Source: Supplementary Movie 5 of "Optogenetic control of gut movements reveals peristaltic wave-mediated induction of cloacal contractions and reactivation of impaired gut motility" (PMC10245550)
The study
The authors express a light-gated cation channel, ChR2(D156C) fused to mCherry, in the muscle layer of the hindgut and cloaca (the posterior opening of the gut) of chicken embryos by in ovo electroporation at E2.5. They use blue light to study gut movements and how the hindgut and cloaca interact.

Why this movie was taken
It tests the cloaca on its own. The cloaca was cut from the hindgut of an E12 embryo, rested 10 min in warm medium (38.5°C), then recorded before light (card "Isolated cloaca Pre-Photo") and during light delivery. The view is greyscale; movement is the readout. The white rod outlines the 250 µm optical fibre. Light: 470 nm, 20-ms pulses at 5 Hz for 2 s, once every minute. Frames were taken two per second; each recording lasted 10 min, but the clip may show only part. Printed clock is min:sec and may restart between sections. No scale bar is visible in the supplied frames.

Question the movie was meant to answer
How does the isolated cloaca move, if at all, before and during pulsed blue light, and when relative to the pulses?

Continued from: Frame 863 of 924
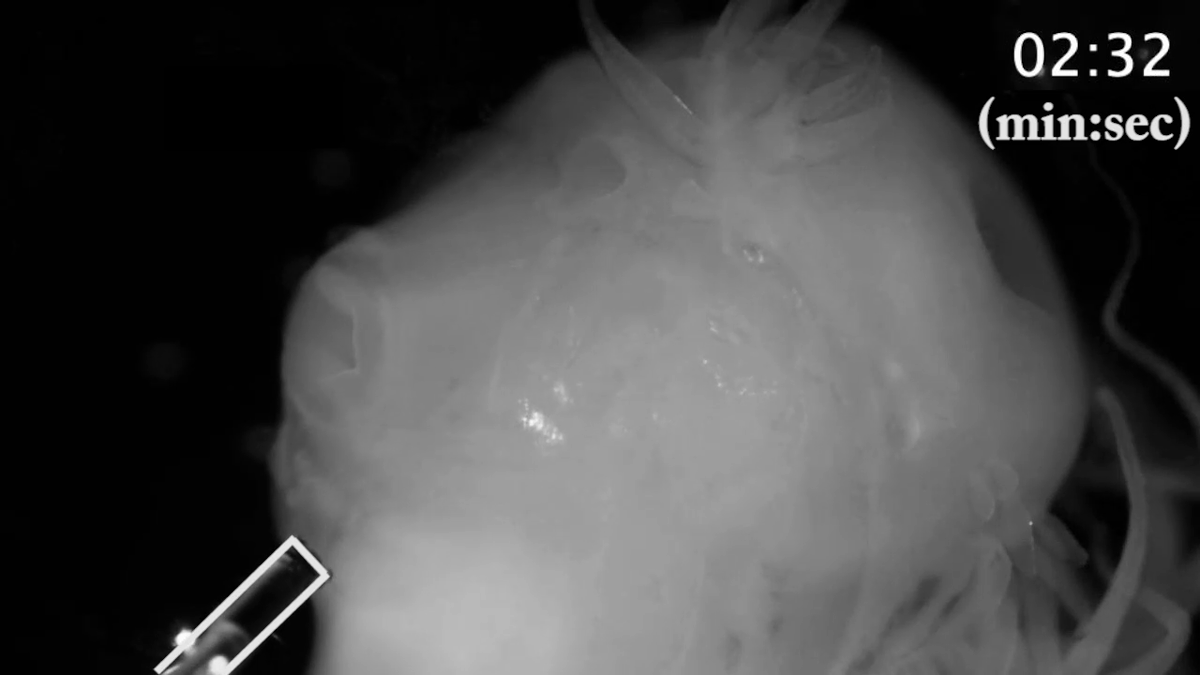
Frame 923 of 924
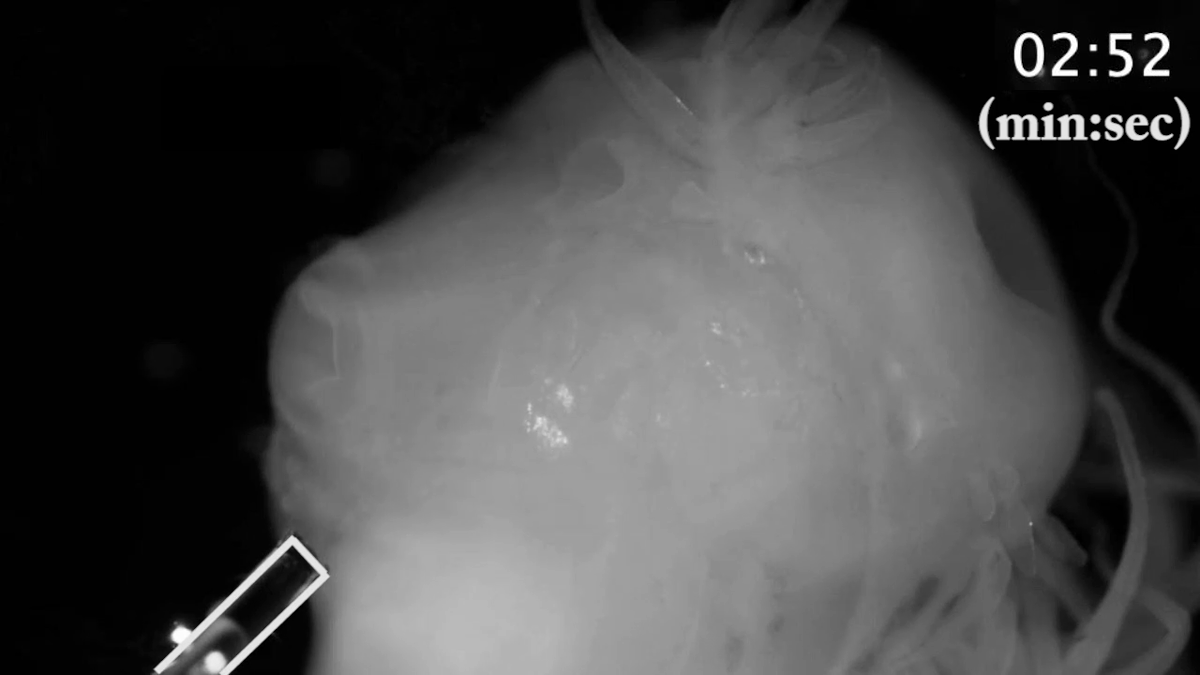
The cloaca relaxes most of the way from its third contraction and starts no new strong one before the clip ends. Between 02:32 and 02:52 the lip's outer face creeps outward by about 60 µm. The creep is interrupted at about 02:38-02:42 by a weak tightening without a light bar, in which the outer face draws in by about 15-20 µm and the crease behind it jumps outward by roughly 80-90 µm, then holds to within about 20 µm. About nine-tenths of the shortening is now regained, leaving the lip some 35 µm short of its position before the train. The slow tail again fits fading muscle tone and viscoelastic recoil.

Across the clip, the isolated cloaca makes no large contraction before light, only weak tightenings of its rim, and then one strong transient contraction per train, developing mostly after light-off and relaxing over tens of seconds. The weak tightenings continue between trains. Cloacal muscle can therefore contract without the hindgut, with light the very probable trigger of the strong events. A channel-free control would be needed to exclude heating or native light sensitivity, and the movie cannot separate direct muscle activation from spread through nerves.

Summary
The isolated E12 cloaca makes no large movement unless driven, but its cut rim tightens weakly by itself. Over about 71 s before light, the rim drew in by 10-20 µm at about 00:04, 00:22 and 00:45 and again as the section ended, roughly every 23 s at the end, while the chamber neither shortened nor bulged visibly. In the light recording, marked trains began at 00:10, 01:10 and 02:10. Each was followed by one strong contraction: the folded end drew back roughly 310-340 µm at mid-lip and 365-410 µm at its upper part, peaking about 5-6 s after train onset; the mid-chamber furrowed and the wall near the feather buds bulged, while the far wall held nearly still. Lengthwise and probably circular muscle therefore shortened around displaced contents. The end re-extended quickly from about 7 s after train onset, then slowly over tens of seconds, back to its starting position by 01:09 and 02:10 and about nine-tenths of the way by 02:52. Weak rim tightenings recurred between trains, at about 00:42, 01:57 and 02:40.

Probably, ChR2(D156C) depolarises muscle near the fibre, calcium entry and cell coupling recruit more muscle, and falling calcium with elastic recoil restores the shape. The movie shows only the mechanics, not these molecular steps.

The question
Before light, the cloaca made no large contraction (frames 97-311), only weak local rim tightenings. This fits other work in which E12 cloacas cut from the hindgut lost their strong contractions (PMC8874353). During light delivery, it contracted strongly once per train, not at 5 Hz. Strong shortening became visible as each train ended (frames 443, 623) or within about a second afterwards in the third, then grew mostly in the dark (frames 447, 627, 811). A slight narrowing late in the first train (frame 441) could have been either its start or a spontaneous tightening. The cloaca largely relaxed before the next train or the end of the clip (frames 613, 795, 923).

The movie answers how and when this cloaca moves clearly for the part shown. It answers cause only partly: it shows one preparation, three trains and no channel-free control, and much of each 10-min recording is absent. Another movie of the study shows an mCherry-only cloaca with no contraction clearly tied to its two trains, but that tissue was already contracting irregularly and its treatment is not stated, so it is a limited control.

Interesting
1. The contraction builds after light-off, yet starts to relax within seconds, although D156C channels stay open far longer than wild-type ones (PMC8909857). A regenerative calcium response that ends itself could explain this. The timing is clear, the mechanism a guess. Image calcium and force together, and block L-type channels or potassium channels.

2. At the peak the upper folded end has moved about three times as far as the part beside the fibre or more, and mid-chamber also furrows. Excitation may spread through gap junctions or nerves, but scattered light, uneven expression or local stiffness could also explain it. I am confident of the pattern, not the route. In mouse stomach, blocking gap junctions weakened and slowed light-evoked contraction (PMC8039938). Map mCherry, move the fibre, and compare tetrodotoxin with gap-junction blockers.

3. The rim has a weak rhythm of its own that never recruits the chamber, while a light train recruits the whole chamber and repeats almost identically each minute. Local pacemaker-like cells at the cut end, perhaps in a stump of hindgut, could drive it, with coupling too weak to spread. I am confident of the small movements, not of their source. Image calcium at the rim, trim the stump, and deliver trains at different phases of the rhythm. The second and third contractions lagged the first by at most about half a second, which is within the frame interval.

